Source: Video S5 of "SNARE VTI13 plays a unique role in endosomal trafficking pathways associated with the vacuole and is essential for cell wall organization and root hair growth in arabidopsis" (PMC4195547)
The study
The authors ask what VTI13, a member of the VTI family of vesicle-fusion (SNARE) proteins, does in root hair growth in Arabidopsis thaliana. They use a mutant, GFP-tagged VTI13, drug treatments, confocal microscopy and electron microscopy.

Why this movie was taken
It belongs to a set of three testing brefeldin A (BFA), a fungal toxin that inhibits certain vesicle-trafficking regulators and is used to tell classes of endosomal compartments apart. The set is DMSO vehicle, 10 µM BFA and 50 µM BFA; this file is the 10 µM one, identified by file number. A root hair of a 5-day-old seedling expressing 35S:GFP-VTI13 (green) was treated for 10 min before live confocal imaging and kept in the treatment solution. Red is FM4-64, a lipophilic dye that labels the plasma membrane and internal membranes involved in endosomal trafficking. Single panel, 50 frames. Frame interval is not stated; the scale bar is unlabelled in the frames (the matching figure's bars are 5 µm).

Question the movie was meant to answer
How are the GFP-VTI13-labelled structures arranged, how do they behave over time at this BFA dose, and how does the green signal relate to the red?

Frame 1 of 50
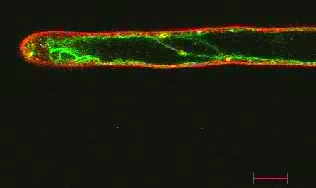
A root hair is a single epidermal cell that grows only at its tip: secretory vesicles fuse with the apical plasma membrane, endocytosis retrieves the excess, and a large vacuole fills the shank behind. SNAREs such as VTI13 help membranes recognise each other and fuse, so where GFP-VTI13 sits suggests which compartments it serves, although the 35S promoter may overload some of them. BFA blocks sensitive ARF-GEFs, the activators of the GTPases that drive vesicle budding; in Arabidopsis roots it commonly gathers trans-Golgi/early endosomal membranes into aggregates while leaving the tonoplast largely intact. The test is whether VTI13 membranes behave like either class.

After at least 10 min in 10 µM BFA, this hair keeps its polarised layout. FM4-64 outlines the plasma membrane around the dome and shank, with only diffuse signal inside the apex. GFP-VTI13 is strongest just behind the apex, in looped, folded membranes, and continues as a thin layer lining the dark, probably vacuolar, lumen, which strands cross. This pattern suggests tonoplast and its subapical folds. The two markers overlap mainly in small bodies at the extreme tip and along the strands and cortex, probably endosomes; whether the apical cluster is BFA-induced cannot be judged from one frame.

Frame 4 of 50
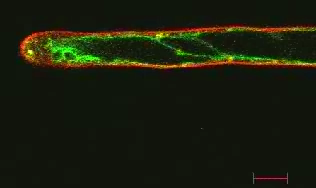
The GFP-VTI13 membranes behind the apex are flexible and keep rearranging in BFA: the open arches draw in over these frames until one closes into a ring around a dark centre, while the cluster as a whole stays in place. A ring like this fits a fold of tonoplast or a small vacuolar lobe cut in cross-section, probably pushed about by actin-driven cytoplasmic motion. A sheet tilting through the optical section would look similar, so this is not evidence of fusion.

At the extreme tip, one double-labelled body stays bright and shifts only slightly, while its smaller neighbours flicker and mostly fade. Bodies drifting in and out of focus would do this, as would endosomes beginning to gather, which BFA can cause; the main body does not brighten, so gathering is not shown. The transvacuolar strands persist, and the bodies carrying both markers on one strand and at the nearby cortex shift slightly tipward, while another at the strands' basal junction edges away from the tip, suggesting that transport continues in both directions. The dome has not measurably advanced, but the interval is too short to call growth arrested.

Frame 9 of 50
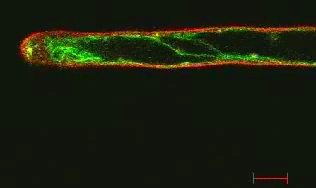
The membranes of this hair stay mobile in BFA, and traffic runs both ways along the shank. A body carrying GFP-VTI13 and FM4-64 near the base of a transvacuolar strand runs away from the tip, covering more than half the hair's width in about three frames, then nearly stops. At the opposite cortex, the bodies where the strands attach creep slowly tipward and lose FM4-64 signal. Fast runs, slow creep and pauses in opposite directions fit actin-myosin transport, though the actin is not labelled.

Behind the apex, the GFP-VTI13 ring widens, flattens into an arch and then gives way to finer, overlapping folds, while the neighbouring loop nearer the tip rounds up into a ring of its own. The first ring was therefore a passing shape, as expected of a flexible tonoplast with several lobes, and not a fixed BFA aggregate.

At the extreme tip, the double-labelled body resolves briefly into two, then becomes one compact patch, later elongated along the dome. Its persistence makes gathered endosomes more likely than a passing body, but without the vehicle control this cannot be assigned to BFA. The dome still shows no measurable advance.

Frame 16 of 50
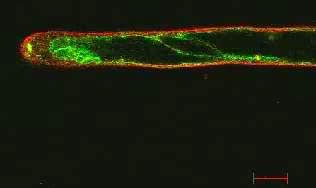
The VTI13-bearing membranes keep refolding behind the apex without breaking up or gathering into a BFA-type body. The tipward GFP-VTI13 ring opens into an arch, and the loose folds behind it draw into a denser, crinkled mass: its basal end thickens against one cortex, and its tipward edge becomes a rounded front that sits slightly farther from the dome. This fits a tonoplast lobe being pushed and folded by the surrounding cytoplasm, though tilting through the optical section could contribute. The folds carry little FM4-64, as expected if the dye has not reached the tonoplast.

At the extreme tip, the double-labelled patch stays beside the dome throughout, in contrast to the restless folds. That favours endosomal membrane held at the apex, but not specifically a BFA effect. The body near the strand base remains paused for most of the interval, then steps slightly farther from the tip and brightens in both markers, so intermittent transport probably persists. One transvacuolar strand loses its kink while the other's attachment at the cortex slides slowly tipward, and the dome still does not measurably advance.

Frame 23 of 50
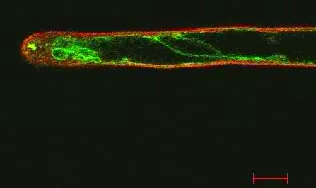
The tonoplast-like membranes behind the apex go on reshaping in BFA, and a rounded compartment emerges again from the crinkled mass. An arched GFP-VTI13 fold at its tipward end curves round toward the nearer cortex, closes within a few frames and sharpens into a ring with a dark centre, while denser folds remain attached behind it. The ring carries little FM4-64, so a small vacuolar lobe or tonoplast fold in cross-section fits better than an endosomal aggregate. Recurrence of this shape suggests repeated folding, though the optical section cannot show whether the lobe is separate from the main vacuole.

At the extreme tip, the double-labelled patch rounds up and shifts slightly inward from the dome, ending compact but lobed. It therefore stays in the apical cytoplasm without being fixed against the plasma membrane, probably as clustered endosomes. The paused body near the strand base sets off again late in the interval: it steps away from the tip over two frames while dimming in both markers, and is then lost. Just beyond it, a GFP-VTI13-lined loop bulges from the strand into the vacuole, probably a fold of tonoplast over moving cytoplasm. The dome still does not measurably advance.

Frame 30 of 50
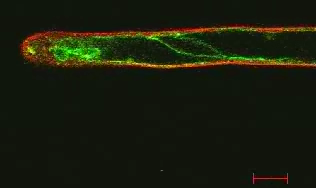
The vacuolar membranes behind the apex keep a recognisable form for longer here, while the material around them shifts. The GFP-VTI13 ring persists through the whole interval, its dark centre narrowing and blurring. This lobe is therefore more durable than the first ring, which soon opened. The folds attached behind it briefly open into an elongated loop, then draw away from the nearer cortex and end as a shorter, blunt mass. Its membranes still carry little FM4-64, so a refolding tonoplast remains a better reading than a BFA-type aggregate.

At the extreme tip, the double-labelled patch stretches, becomes branched or hooked, then shrinks and dims in both markers. A loose cluster of endosomes changing arrangement would do this, and it argues against a steadily growing BFA body. Since the folds also lose sharpness, focus drift may explain part of the dimming, so dispersal is not established. The transvacuolar strands persist, and the dome shows no measurable advance.

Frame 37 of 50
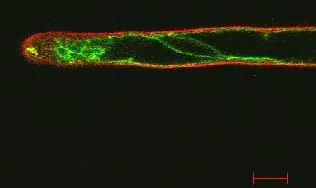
The tonoplast-like membranes behind the apex loosen from one blunt mass into two groups of small, dark-centred loops joined by a narrow bridge. The tipward GFP-VTI13 ring remains recognisable as its outline becomes angular, briefly with a spur toward one cortex, while the basal folds open into adjoining loops. This fits vacuolar lobes or tubules swelling, folding and turning within one connected membrane system. A single optical section cannot show whether they are separate vacuoles, so fission is not established. The loops still carry little FM4-64, and opening is the reverse of what progressive gathering into a BFA body would produce.

At the extreme tip, the double-labelled patch fluctuates, then brightens again in both markers and ends as a compact, slanted body. Its recovery weakens the earlier possibility of dispersal and favours a persistent endosomal cluster whose shape or focus varies. The transvacuolar strands shift but stay continuous, so the vacuole's internal architecture is holding. The dome still does not measurably advance.

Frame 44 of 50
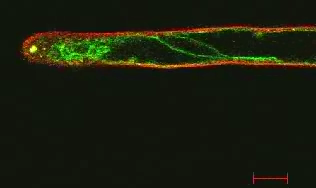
The tonoplast-like membranes behind the apex crowd together and then part around a dark space, so the open loops of the last interval were another passing state. The GFP-VTI13 loops first stay open, with an edge reaching toward one cortex, then draw into a continuous mesh in which the long-lived tipward ring is still clear at first; it later flattens and is no longer recognisable. A dark space meanwhile clears in the middle of the mesh, leaving two dense groups joined along one side, the basal one slightly farther from the tip. Crowding and parting suit connected, flexible vacuolar lobes better than repeated fission and fusion, though some loss of ring detail may be focus.

At the extreme tip, the slanted double-labelled patch contracts, briefly extends a tail, then rounds into a bright, compact body with a small spot beside it. This supports a persistent endosomal cluster, perhaps BFA-sensitive, but earlier reversals argue against reading the rounding as progressive aggregation. A faint body at the cortex farther back creeps tipward, while against the opposite cortex a faint GFP-VTI13 swelling appears and begins to move the other way, so slow transport or cytoplasmic drift continues. The strands persist; the dome does not measurably advance.

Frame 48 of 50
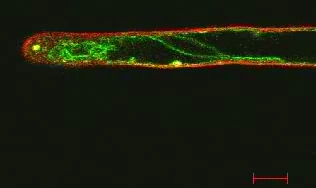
The connected, tonoplast-like membranes behind the apex hold an open shape through this interval. The two GFP-VTI13 groups stay apart around the same dark space, the basal one at first showing distinct small loops, while the membrane framing the space sharpens along one side and becomes visible along the other. This fits lobes of one flexible vacuolar system lying unfolded, although membrane above or below the section could supply the links. An open space this late in the movie, its membranes still with little FM4-64, argues against collapse into a BFA body at 10 µM.

At the extreme tip, the double-labelled body loses its neighbouring spot and moves slightly inward, remaining compact. Whether the spot merged or left focus is unresolved. Farther back, the faint GFP-VTI13 swelling at the cortex slides away from the tip by about two-thirds of the hair's width, then stops and brightens strongly in both markers over the last two frames. A run ending in a pause resembles the stop-and-go movement of late endosomes in Arabidopsis root hairs [PMC4731515], although the sudden brightening suggests that it, or a second body, also came into focus. The strands persist and the dome still does not measurably advance.

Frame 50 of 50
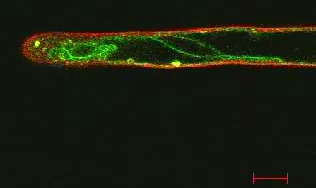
The tonoplast-like membranes behind the apex remain open and flexible to the end. GFP-VTI13 still lines an elongated dark space, its edge against one cortex smoothing into a continuous curve while the basal folds reach slightly farther from the tip. This supports one pliable vacuolar system, although a single section cannot prove continuity.

At the extreme tip, the double-labelled body shifts slightly toward one flank and ends small and compact, so the endosomal cluster persists without growing. The bright cortical body stays put, and a smaller one nearer the tip now shows a hollow centre, possibly a swollen endosome or small vacuole, though it is close to the resolution limit.

Over the movie, 10 µM BFA neither collapses the main VTI13 membranes nor stops their motion, as expected of tonoplast. The study's 50 µM hair also keeps a GFP-VTI13 vacuolar lining but carries large GFP-VTI13 masses with little FM4-64, which this hair lacks. Neither that hair nor the vehicle hair shows a single apical double-labelled body like this one, but a vacuole fills both of those tips, so the difference cannot be assigned to BFA. The dome shows no advance and ends very slightly farther back, probably by drift or tilt; without a frame interval, growth arrest cannot be claimed.

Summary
A root hair grows by delivering secretory vesicles to its tip, with endosomes and a large vacuole behind. SNAREs such as VTI13 help membranes fuse along these routes. After at least 10 min in 10 µM BFA, GFP-VTI13 marks a tonoplast-like lining, transvacuolar strands and a folded membrane system behind the apex. Times are frame numbers, as the interval is unknown. The folds were open arches at frame 1, one a ring by 4; a neighbouring loop was a ring by 9 and opened into a crinkled mass by 16. A ring formed again by 23 and lasted to about 40, then was lost as a dark space opened between two groups (44–50). The folds' basal edge moved about half a hair width farther from the tip, which fits flexible vacuolar lobes. Bodies carrying both markers ran away from the tip near a strand base (4–7, 20–22) and along the cortex (44–47), while others crept tipward. One apical body was bright from frame 1; its neighbours came and went, and it was compact by 44–50. The strands persisted, and the dome did not advance.

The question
Partly answered. GFP-VTI13 is arranged as a cortical lining, strands, subapical folds and small bodies. The folds keep remodelling throughout (frames 1, 9, 30, 44 and 50), without collapsing into a BFA-type aggregate. They carry little FM4-64; the markers overlap mainly in the apical body (clearest at 44 and 50) and in cortical or strand bodies (1 and 50). This suggests two pools, tonoplast-like and endosomal, in line with the reported localisation of VTI13 to early endosomes and the vacuole membrane [PMC9815543]. Vacuolar lining is also present in the vehicle and 50 µM movies. The vehicle hair has many small, scattered double-labelled bodies; the 50 µM hair has large GFP-VTI13 masses with little FM4-64 and an FM4-64 cluster with little GFP. The main pool's organisation therefore tolerates 10 µM, and gathering may need the higher dose. With one hair each, vacuoles filling the other two tips and no frame interval, it cannot be shown whether the apical body is BFA-induced or motion is slowed.

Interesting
First, the apical double-labelled body stays while its neighbours vanish, and it moves inward from beside the dome (frame 12) to over a third of a hair width behind it (50). A BFA-sensitive trans-Golgi/early endosomal pool may be held there. Confidence is low: the body does not grow, and focus may change. Z-stacks with VHA-a1 or SYP61 markers, vehicle-treated hairs with cytoplasm-filled tips and BFA washout would test this.

Second, a small cortical body close to one position in frames 30 and 44 has a hollow centre by frame 50. It could be a swelling late endosome or a small vacuole. Confidence is low, near the resolution limit. Super-resolution imaging with RabF2 (ARA7) markers, and wortmannin as a positive control for swelling, would help.

Third, the subapical folds remodel constantly while both transvacuolar strands stay continuous, although one straightens and the other's cortical attachment slides tipward by about half a hair width. Actin may hold the strands while cytoplasmic motion deforms the lobes. Confidence is moderate for the contrast, low for the cause. Lifeact imaging with low-dose latrunculin B, alongside a tonoplast marker, would test it.

